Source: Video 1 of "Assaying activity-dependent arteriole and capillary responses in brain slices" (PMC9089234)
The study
A protocol paper. The authors keep acute slices of rodent cerebral cortex alive in a bath, electrically stimulate the neurons, record the field potential, and film a nearby blood vessel to study how neuronal activity acts on vessels cut off from blood flow and pressure.

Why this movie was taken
It is the example experiment on an arteriole. It is a single transmitted-light view with no fluorescent marker; species, age and genotype are not given for this movie. The protocol places a glass recording electrode 10 to 30 µm from the vessel, and a stimulating electrode about 500 µm from it. The bath is first control solution, then contains 200 nM U46619, a thromboxane A2 analogue acting on receptors of the vessel's mural cells; the green label "U46619" marks the drug. A red circle marks the neuronal stimulation (protocol: 200-300 µA pulses, 20 Hz, 3 s). The protocol takes an image every 5 s; playback is 80 times real speed. No clock or scale bar is visible in the two frames seen.

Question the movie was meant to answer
Does the arteriole's diameter change with the drug and with neuronal stimulation, and if so in which direction, when and where along the vessel?

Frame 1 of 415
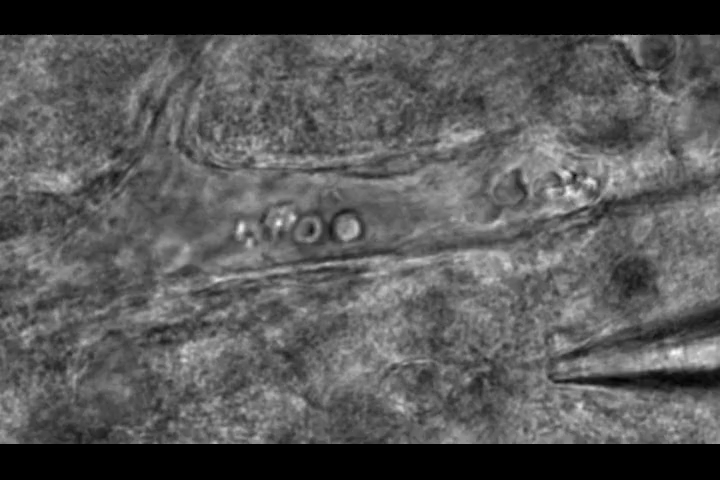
The arteriole in this cortical slice is a tube of endothelium wrapped by contractile mural cells, mainly smooth muscle, and embedded in neuropil. In the living brain, blood pressure stretches that muscle and keeps it partly contracted, so it can either narrow further or relax when neurons and astrocytes release vasoactive signals, raising local blood flow. Slicing removes pressure and flow, and with them most of this myogenic tone. U46619 should restore tone by activating thromboxane receptors, which in smooth muscle raise calcium and sensitise the contractile machinery to it. Stimulation can then test whether neuronal activity relaxes or constricts the wall without any help from flow.

No drug label or stimulation mark is present, so this is probably the control baseline. The vessel looks open and slack: its two walls enclose a wide lumen along the middle stretch, and it appears to give off a branch where the upper wall curves away. The round bodies inside are probably stranded red cells, some of them crenated or clumped, and they fill only part of the lumen's width. The recording pipette ends in the neuropil beside the lower wall, where it can sample local field potentials. A single frame cannot prove absence of tone; later narrowing will be measured against this width.

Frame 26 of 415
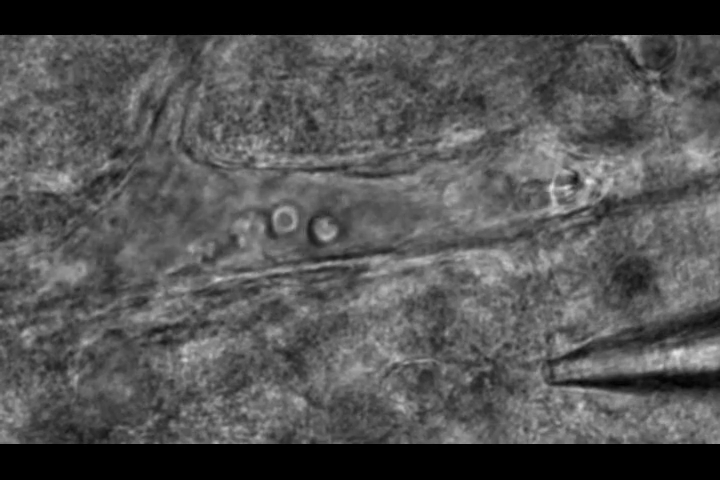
The arteriole is holding a steady baseline: with no drug label or stimulation mark, its two walls keep the same separation along the middle stretch and at the branch, so the mural cells show no spontaneous vasomotion or creeping contraction. That stability matters, because a later narrowing could then be attributed to U46619 rather than to drift of the slice.

The lumen's contents do move. The row of presumed red cells drifts slowly away from the pipette's end of the vessel, the leading cells somewhat farther than those behind, and individual cells tilt and change outline. In the cluster farther along, one cell briefly turned nearly edge-on, a thin profile that fits a disc-shaped red cell. These cells are therefore loose in the plasma or bath fluid rather than stuck to endothelium. Since the walls are still, the arteriole is probably not pushing them; bath fluid seeping through cut vessel ends, or a volume change outside the view, is more likely.

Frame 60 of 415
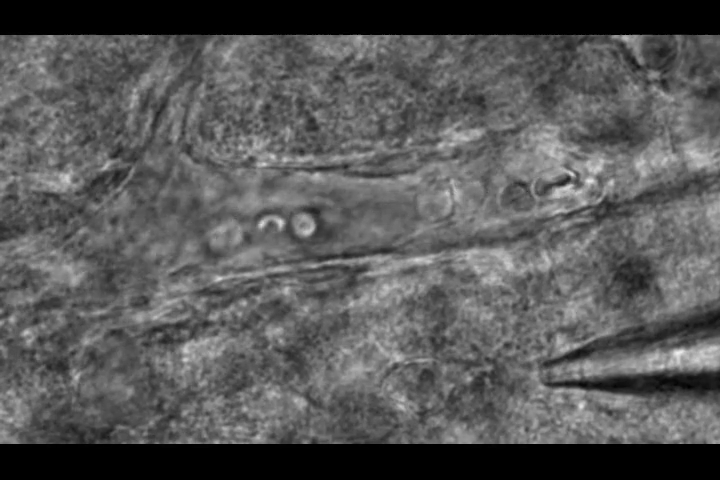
The arteriole keeps its resting calibre: neither wall moves inward or outward along the middle stretch, and the mouth of the branch stays open, still with no drug label or stimulation mark. The longer this lasts, the firmer the baseline. It fits mural cells with little active tone, but steady, non-oscillating tone would look the same.

The presumed red cells keep creeping toward the branch, by less than one cell diameter. The rearmost of the row now moves at least as far as those ahead, so the earlier stretching of the row has not continued. The leading cell fades from view near the lower wall, probably by leaving the focal plane, though lysis is possible. Another changes from a ring to an arc, as a tilting cupped or disc-shaped cell would. Nearer the pipette, pale cells shift the same way and the cluster rearranges. Movement along this much of the lumen again favours a weak fluid leak over wall contraction.

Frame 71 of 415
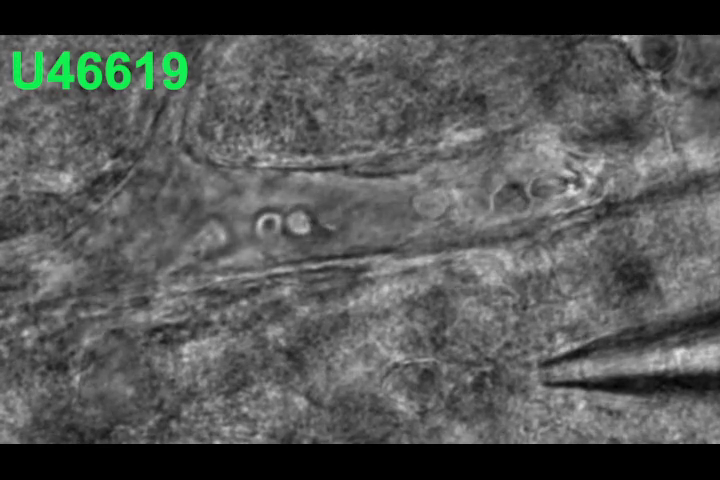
U46619 is marked as present from this frame, but the arteriole has not visibly responded. Both walls keep their baseline separation along the middle stretch, and the branch mouth stays open. Only three of every five frames hold a new image, so at one image per 5 s each frame lasts about 3 s, and the baseline lasted about three and a half minutes. The drug still has to wash into the bath, diffuse through the neuropil and reach thromboxane receptors on the mural cells. Only then can calcium and probably Rho-kinase signalling drive actin-myosin contraction. The unchanged calibre therefore probably reflects delay rather than insensitivity. Slightly altered sharpness along the branch walls fits a small focus shift, not constriction.

The foremost visible red cell creeps farther toward the branch and changes from a rounded to a tapered profile, probably by tilting. The two behind it barely advance and draw closer together, so the row spreads again at its front. With the walls still, this does not yet report contraction.

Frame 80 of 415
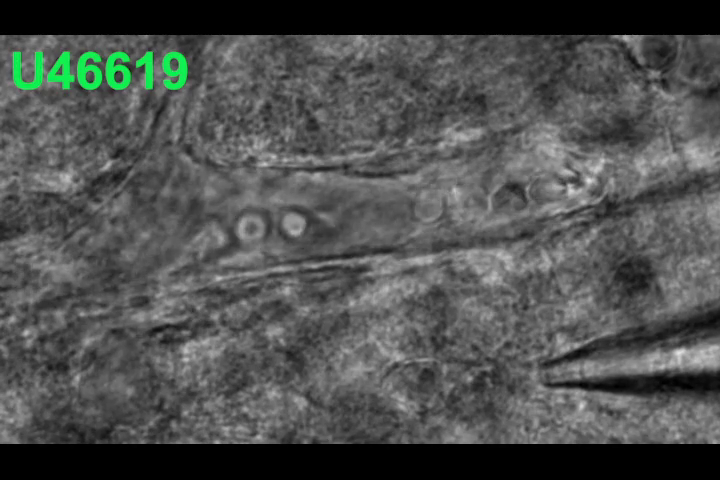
The arteriole still has not constricted, roughly half a minute after the drug mark, counting 5 s per new image. Both walls keep their separation along the middle stretch, and the branch mouth is as open as before. That is still compatible with wash-in: U46619 must penetrate the slice before enough thromboxane receptors are occupied to drive contraction.

The presumed red cells no longer move as a group. The foremost, tapered cell stays put, perhaps caught near the wall. The ring-shaped cell behind it advances steadily by a little over half its diameter, while its bright partner first follows, then slips back, opening a gap between them. Such unequal movement is not what a squeezing wall would be expected to produce and suggests that weak fluid drift is now combined with random jostling. The arc has become a complete ring with a darker centre, supporting a biconcave red cell tilting face-on. A thin fragment behind the pair, possibly a platelet or cell debris, also tumbles freely.

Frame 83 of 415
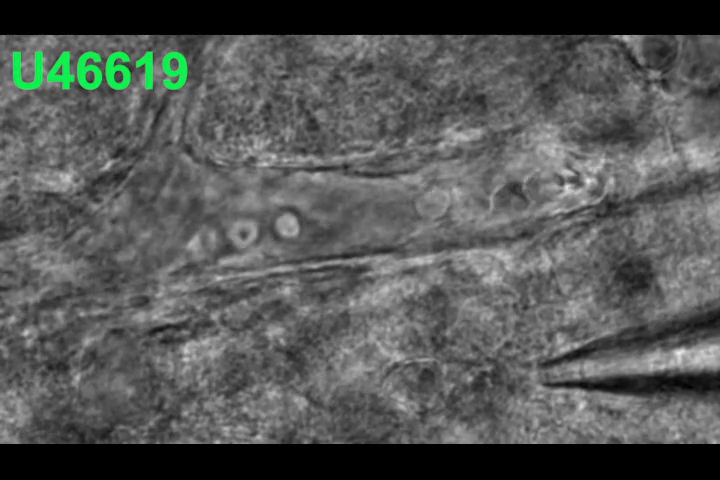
The arteriole still shows no constriction about 10 s later, counting 5 s per new image. Both walls and the branch mouth hold their positions, so any rise in smooth-muscle tension after U46619 is not yet enough to shorten the muscle visibly. Drug penetration and receptor signalling remain the likely delay.

The three leading red cells move together again, about a quarter of a cell diameter toward the branch. The tapered cell takes part, so my suggestion that it was caught near the wall now looks unlikely. The ring-shaped cell also sinks slightly toward the lower wall, and the thin fragment behind the pair fades, probably by tumbling out of focus. The pale cell nearer the pipette does not follow but shows a fuller outline. Weak, uneven fluid movement explains this best: similar drift occurred before the drug, although slight contraction outside the view cannot be excluded.

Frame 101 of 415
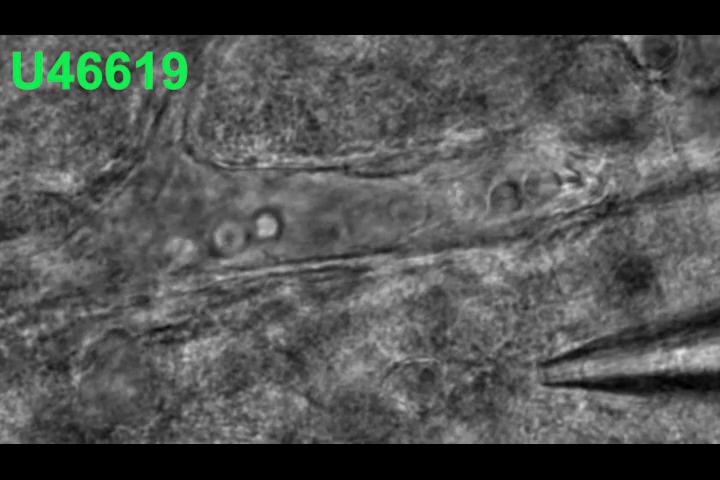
The arteriole still has no convincing constriction about one and a half minutes after U46619 was marked, counting 5 s per new image. The two walls keep their separation along the middle stretch to within about 1%, no more than refocusing could produce, and the branch mouth stays open. Smooth-muscle force is therefore still too low to shorten the wall measurably, probably because the drug is still entering the slice and engaging its receptors.

The lumen contents are less quiet. The three leading red cells barely move at first, the bright one closing up on the ring-shaped cell ahead of it. In the latter half of the interval all three advance together, by about half a cell diameter, toward the branch side. A faint ring, probably the pale cell now out of focus, also lies farther along. Narrowing too slight to see, spread over a long stretch of vessel, could displace fluid this way. But similar drift preceded the drug, so fluid leak remains the simpler explanation.

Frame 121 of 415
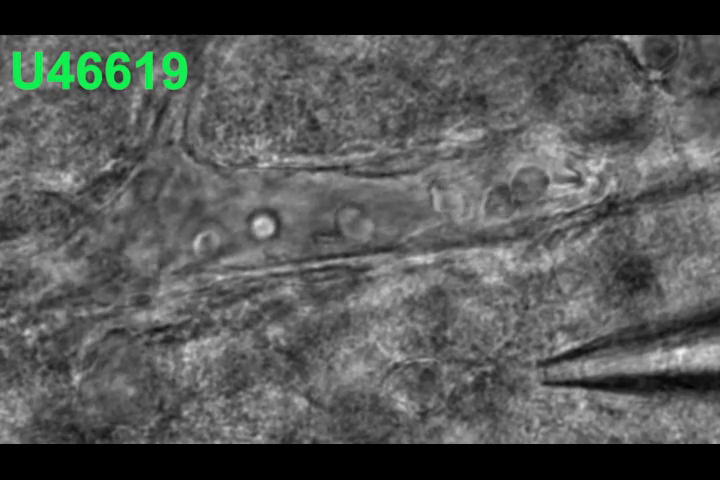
The arteriole still shows no clear constriction roughly two and a half minutes after U46619 was marked, counting 5 s per new image. Along the middle stretch the lumen is at most about 1% narrower than before the drug, hardly changed over this interval, and the branch mouth stays open. Drug penetration and receptor signalling can still account for the delay, so an insensitive segment need not be assumed.

The lumen fluid keeps drifting toward the branch, but unevenly. The pale red cell between the pipette-end cluster and the bright cell travels farthest, more than one cell diameter, and comes into focus as a cupped or folded outline. The bright cell barely moves. The ring-shaped cell ahead of it drifts on late in the interval, shrinking to an arc as it probably tilts, while the tapered cell rounds up and fades, probably by leaving focus. The thin fragment is visible again, supporting tumbling rather than loss. Cells at different depths may sit in faster or slower fluid, or touch the wall; contraction outside the view remains possible but unshown.

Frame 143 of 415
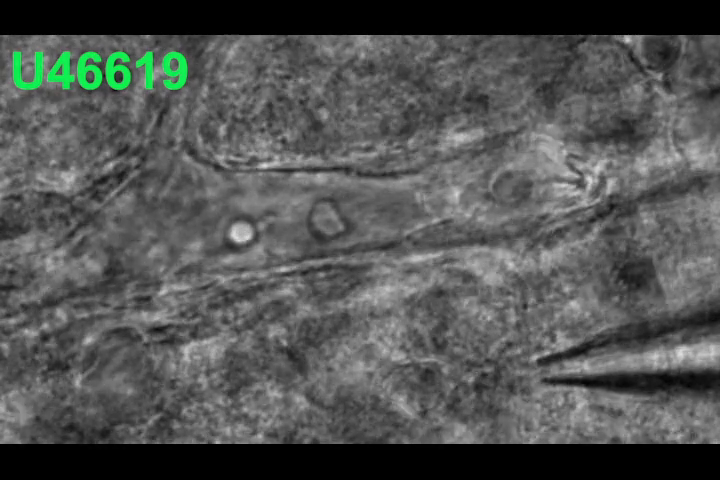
The arteriole is beginning to constrict in U46619, about three and a half minutes after the mark, counting 5 s per new image. Along the middle stretch the lower wall creeps toward the lumen while the upper wall holds its place, leaving the lumen about 3-4% narrower than before the drug; the branch mouth stays open. A delay followed by slow onset is what drug diffusing through tissue to thromboxane receptors on smooth muscle should produce. Focus shifts briefly at the end of the interval, but the narrowing had built up before it. Toward the pipette end, the lower wall's inner edge also shows as a distinct line reaching into the lumen, which could be wall bulging inward or endothelium coming into focus.

Fluid continues to creep toward the branch. The pale red cell advances early and then nearly stops, whereas the bright cell ahead barely moves until mid-interval, then advances; it ends about one diameter farther on. The ring-shaped cell slides toward the lower wall and fades, probably sinking out of focus. One of the paired cells near the pipette end also disappears from view. Squeezing could now contribute to this drift, but similar leakage preceded the drug.

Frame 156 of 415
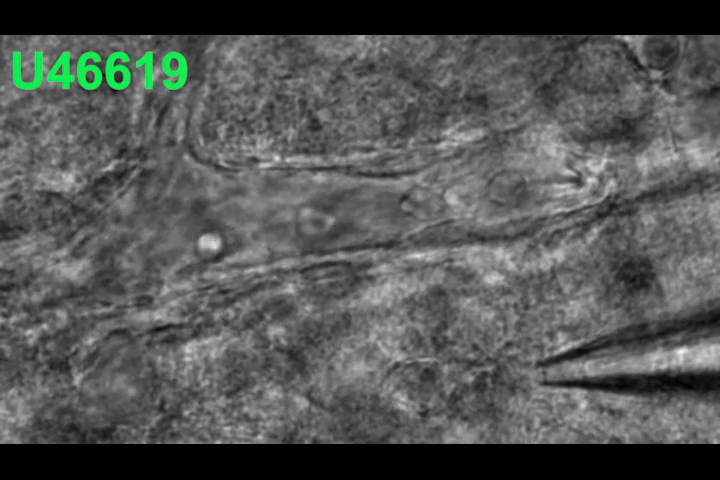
The arteriole goes on constricting in U46619, a little over four minutes after the mark, counting 5 s per new image. The lower wall's inner edge moves farther into the lumen along the middle stretch, taking another 2-3% off its width and leaving it about 6% narrower than before the drug. The upper wall hardly moves, and the branch mouth stays open. Smooth muscle shortening as receptor occupancy rises is the likely cause. The muscle may pull unequally round the vessel, or the tissue may hold the upper wall more firmly. The inner line of the lower wall toward the pipette end persists and looks longer, though refocusing may add to that.

Fluid drift speeds up late. The bright cell stays almost still at first, then moves about one diameter away from the pipette end and sinks toward the lower wall. The pale cell behind it moves only about a third as far and fades, probably leaving focus, while another presumed red cell comes into focus farther back. Unequal movement does not argue against squeezing, because a narrowing tube pushes fluid faster nearer its outlet, but leakage could also contribute.

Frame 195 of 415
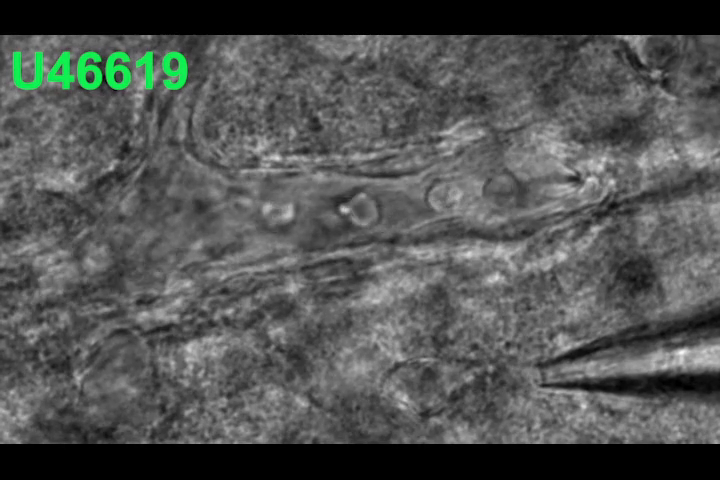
U46619 has now clearly constricted the arteriole, about six minutes after the mark, counting 5 s per new image. The lower wall creeps inward for most of the interval, so the lumen is on average about 8% narrower than before the drug. The narrowing reaches about 11% in the half of the middle stretch nearer the pipette but only about 4% close to the branch; the upper wall and the branch mouth scarcely change. Neuropil just outside the lower wall shifts a little toward the lumen, whereas tissue farther away stays put, so the whole field has not simply moved. Thromboxane-receptor activation of smooth muscle fits this gradual, maintained shortening.

The luminal fluid moves faster. The bright cell creeps at first, then accelerates, travelling about four diameters before fading out of focus. It passes the branch mouth and continues along the parent vessel, so "toward the branch" did not mean into it. The pale cell waits, then advances about one diameter, the cell behind it somewhat more, while the cluster near the pipette hardly moves. This broad, imperfect increase toward the outlet fits fluid being squeezed out by distributed narrowing, although a leak could still contribute.

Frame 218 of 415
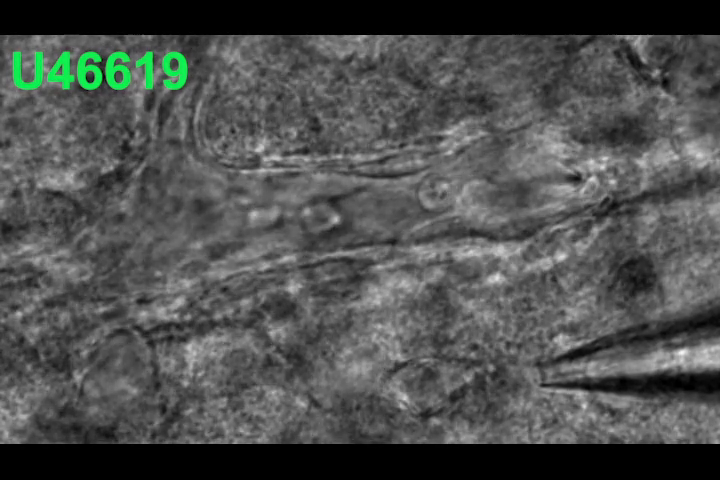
The arteriole holds its U46619 constriction about seven minutes after the mark, counting 5 s per new image. The middle stretch stays some 8-9% narrower than before the drug, wavering by about 1% without further steady narrowing, and the branch mouth stays open. The smooth muscle has probably reached a near-balance between receptor-driven force and the stiffness of the wall and surrounding tissue.

The luminal fluid still drifts the same way, but its late surge has subsided. A blurred pale body past the branch, probably the bright cell below focus, moves less than one diameter before fading. The pale cell advances about half a diameter and the cell behind it about one, closing the gap. The cell nearer the pipette barely moves. Slower outflow once the wall stops closing fits the idea that narrowing had helped drive the surge, while the remaining drift fits leakage. The inner line on the lower wall persists.

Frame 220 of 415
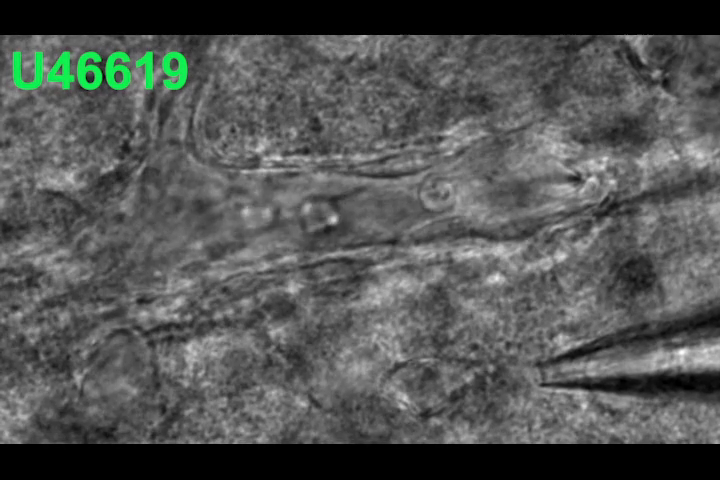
The arteriole keeps its narrowed calibre over this very short interval, about 5 s if each new image is 5 s apart. Both walls keep their separation along the middle stretch, so the muscle shortens no further, and no stimulation mark has appeared. The branch wall's outline changes abruptly at the corner, but neuropil detail elsewhere changes in the same step and returns toward its earlier appearance, so a brief focus jump is likelier than a local contraction.

In that same step the foremost visible red cell shifts slightly farther from the pipette end and its outline becomes patchier. The cell behind it stays in place but changes outline, probably by tilting, and the round cell farther back barely moves. The cells therefore remain loose in nearly still fluid, with no coordinated surge that would suggest a sudden squeeze. This is a useful reference width, with drug tone present, for any coming response to neuronal stimulation.

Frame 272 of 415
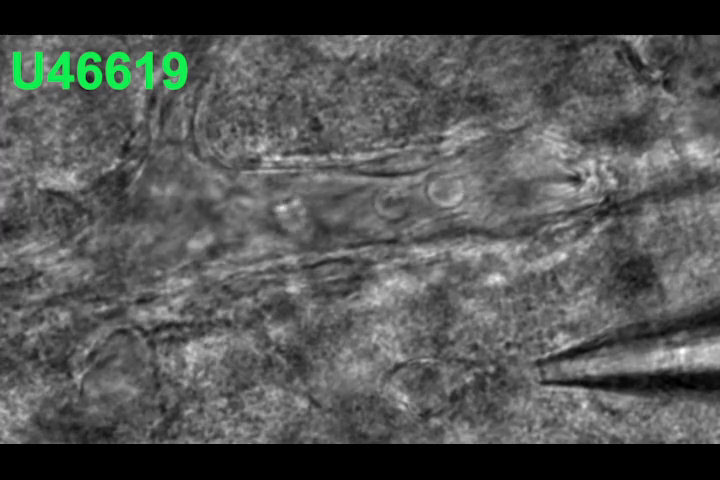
The arteriole sustains its U46619 constriction about ten minutes after the mark, counting 5 s per new image. The middle stretch stays about 8% narrower than before the drug, changing by no more than about 1% over this interval, and the branch mouth stays open. The receptors therefore seem able to hold the smooth muscle shortened without pressure or flow, giving the vessel tone that a dilator could release. The lower wall's inner line toward the pipette end is fainter, which favours focus over a growing local bulge.

The luminal fluid keeps draining away from the pipette end. The foremost red cell travels about two diameters, sinking toward the lower wall and fading, and the one behind moves about one. The round cell farther back waits until mid-interval, then covers just over one, while a pale ring-shaped cell appears behind it and follows more slowly. With the calibre nearly steady, uneven leakage explains most of this. No stimulation mark appears.

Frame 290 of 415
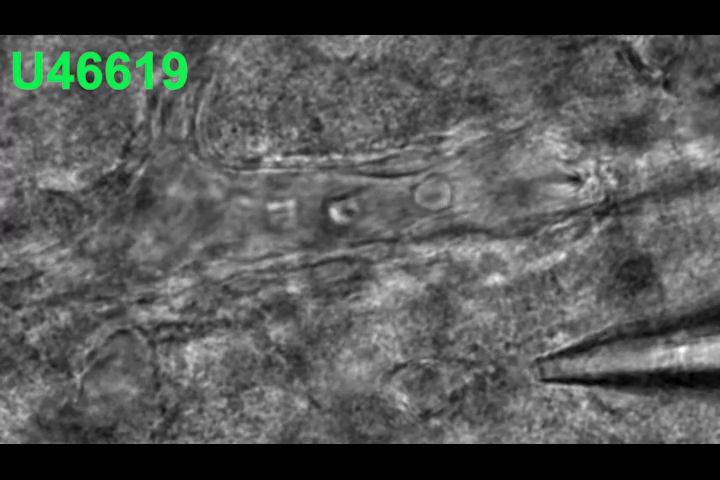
The arteriole constricts slightly further about eleven minutes after U46619 was marked, counting 5 s per new image. The lower wall edges inward until the middle stretch is about 10% narrower than before the drug, against about 8% at the start of the interval; the upper wall and branch mouth hold. Slices commonly show such slowly progressing contraction in this drug, which other workers fit and subtract before measuring responses (PMC3415676). Within the lower wall an oval body becomes clearer and plumper as the edge above it moves in, as a mural cell bulging while it shortens would, although focus could add to this.

Luminal fluid movement remains uneven. The ring-shaped cell advances steadily by about one and a half diameters, sharpening into a cup. The cell ahead shifts slightly early, then stops and takes an angular outline as it probably tilts, while the round cell behind also nearly stops after a small advance. Neighbours stalling on either side of a moving cell points to depth or wall contact, rather than a uniform squeeze. No stimulation mark appears.

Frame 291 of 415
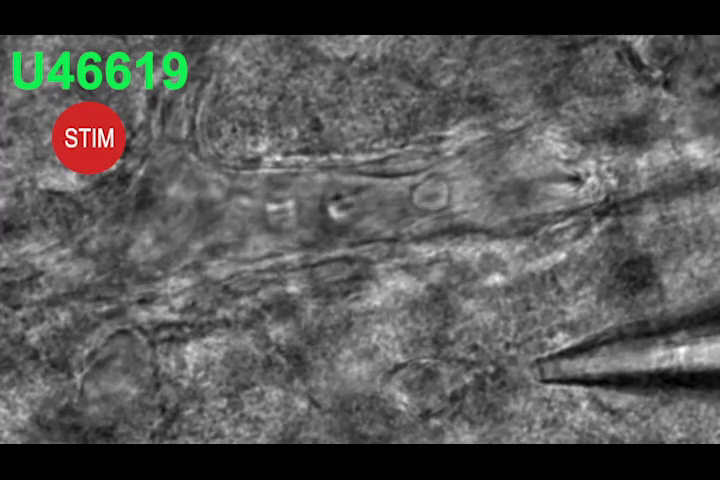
Neurons in the slice are now being stimulated, but the arteriole has not yet responded: along the middle stretch both walls keep their separation, and the branch mouth is unchanged. That is expected within one image, about 5 s at most. Axons fire within milliseconds of each pulse, but the wall must wait for slower steps. In other cortical preparations these include glutamate release, then nitric oxide, prostaglandins, potassium or astrocyte-derived signals reaching the smooth muscle, and finally a change in its calcium and force. The field potential is not shown, so neuronal firing near this vessel is inferred from the mark.

U46619 has left the lumen about 10% narrower than before the drug, so the muscle holds tone that dilators could release and still has room to constrict further. The cup-shaped red cell and the round one behind it shift only slightly away from the pipette end, while the angular cell stays put, continuing the earlier drift rather than signalling a squeeze.

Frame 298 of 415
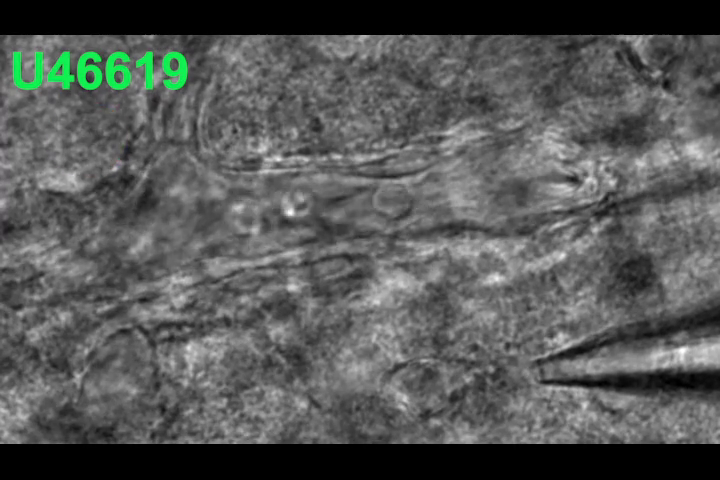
The arteriole constricts abruptly after neuronal stimulation. For about 10 s, counting 5 s per new image, the walls and red cells barely change; then the lower wall pushes into the lumen along the whole middle stretch. Within about 20 s of the mark the lumen is on average 5-6% narrower than just before it, and up to 9% midway. It now lies about 15% below its drug-free width. The oval body in the lower wall plumps up, the upper wall hardly moves, and neuropil close to the wall follows it while tissue about one vessel width away stays put. All three red cells are driven away from the pipette end together, by well over one diameter, far faster than any earlier shared drift.

Smooth muscle shortening fits best, on top of the U46619 tone. In other cortical slices, strong pyramidal-cell firing at 20 Hz constricts arterioles through prostaglandin E2 and neuropeptide Y, but over minutes (PMC12017770). So quick an onset therefore suggests potassium depolarising the muscle or another fast constrictor, which is a guess. Activity-induced swelling of the tissue beside the wall could also press it inward.

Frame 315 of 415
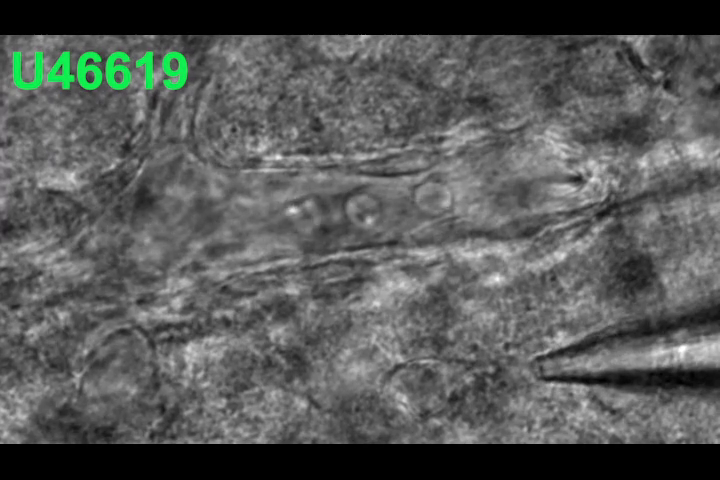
The arteriole relaxes quickly and then dilates. The constriction peaks at the start of this interval; the lower wall then moves outward, passing its pre-stimulus position about 40 s after the mark, counting 5 s per new image. By just over a minute after the mark the lumen is about 4% wider than before stimulation. It remains about 6% narrower than before the drug, so part of the U46619 tone is being released. The oval body in the lower wall flattens, as a mural cell would when it lengthens, and the upper wall moves slightly outward.

The lumen agrees. All three red cells reverse, moving toward the pipette end by roughly one and a half to two and a half cell diameters within about half a minute, then nearly stop. No earlier shared drift went this way, so a steady one-way leak cannot explain it; a widening tube drawing fluid back in can.

The return could simply be decay of a brief constrictor signal, but going past the pre-stimulus width calls for something more. Dilators such as nitric oxide, prostaglandins or astrocyte-derived lipids probably lower smooth-muscle calcium. In other slices preconstricted with U46619, electrical stimulation also dilated arterioles, over minutes (PMC3410924). Shrinkage of activity-swollen tissue could contribute.

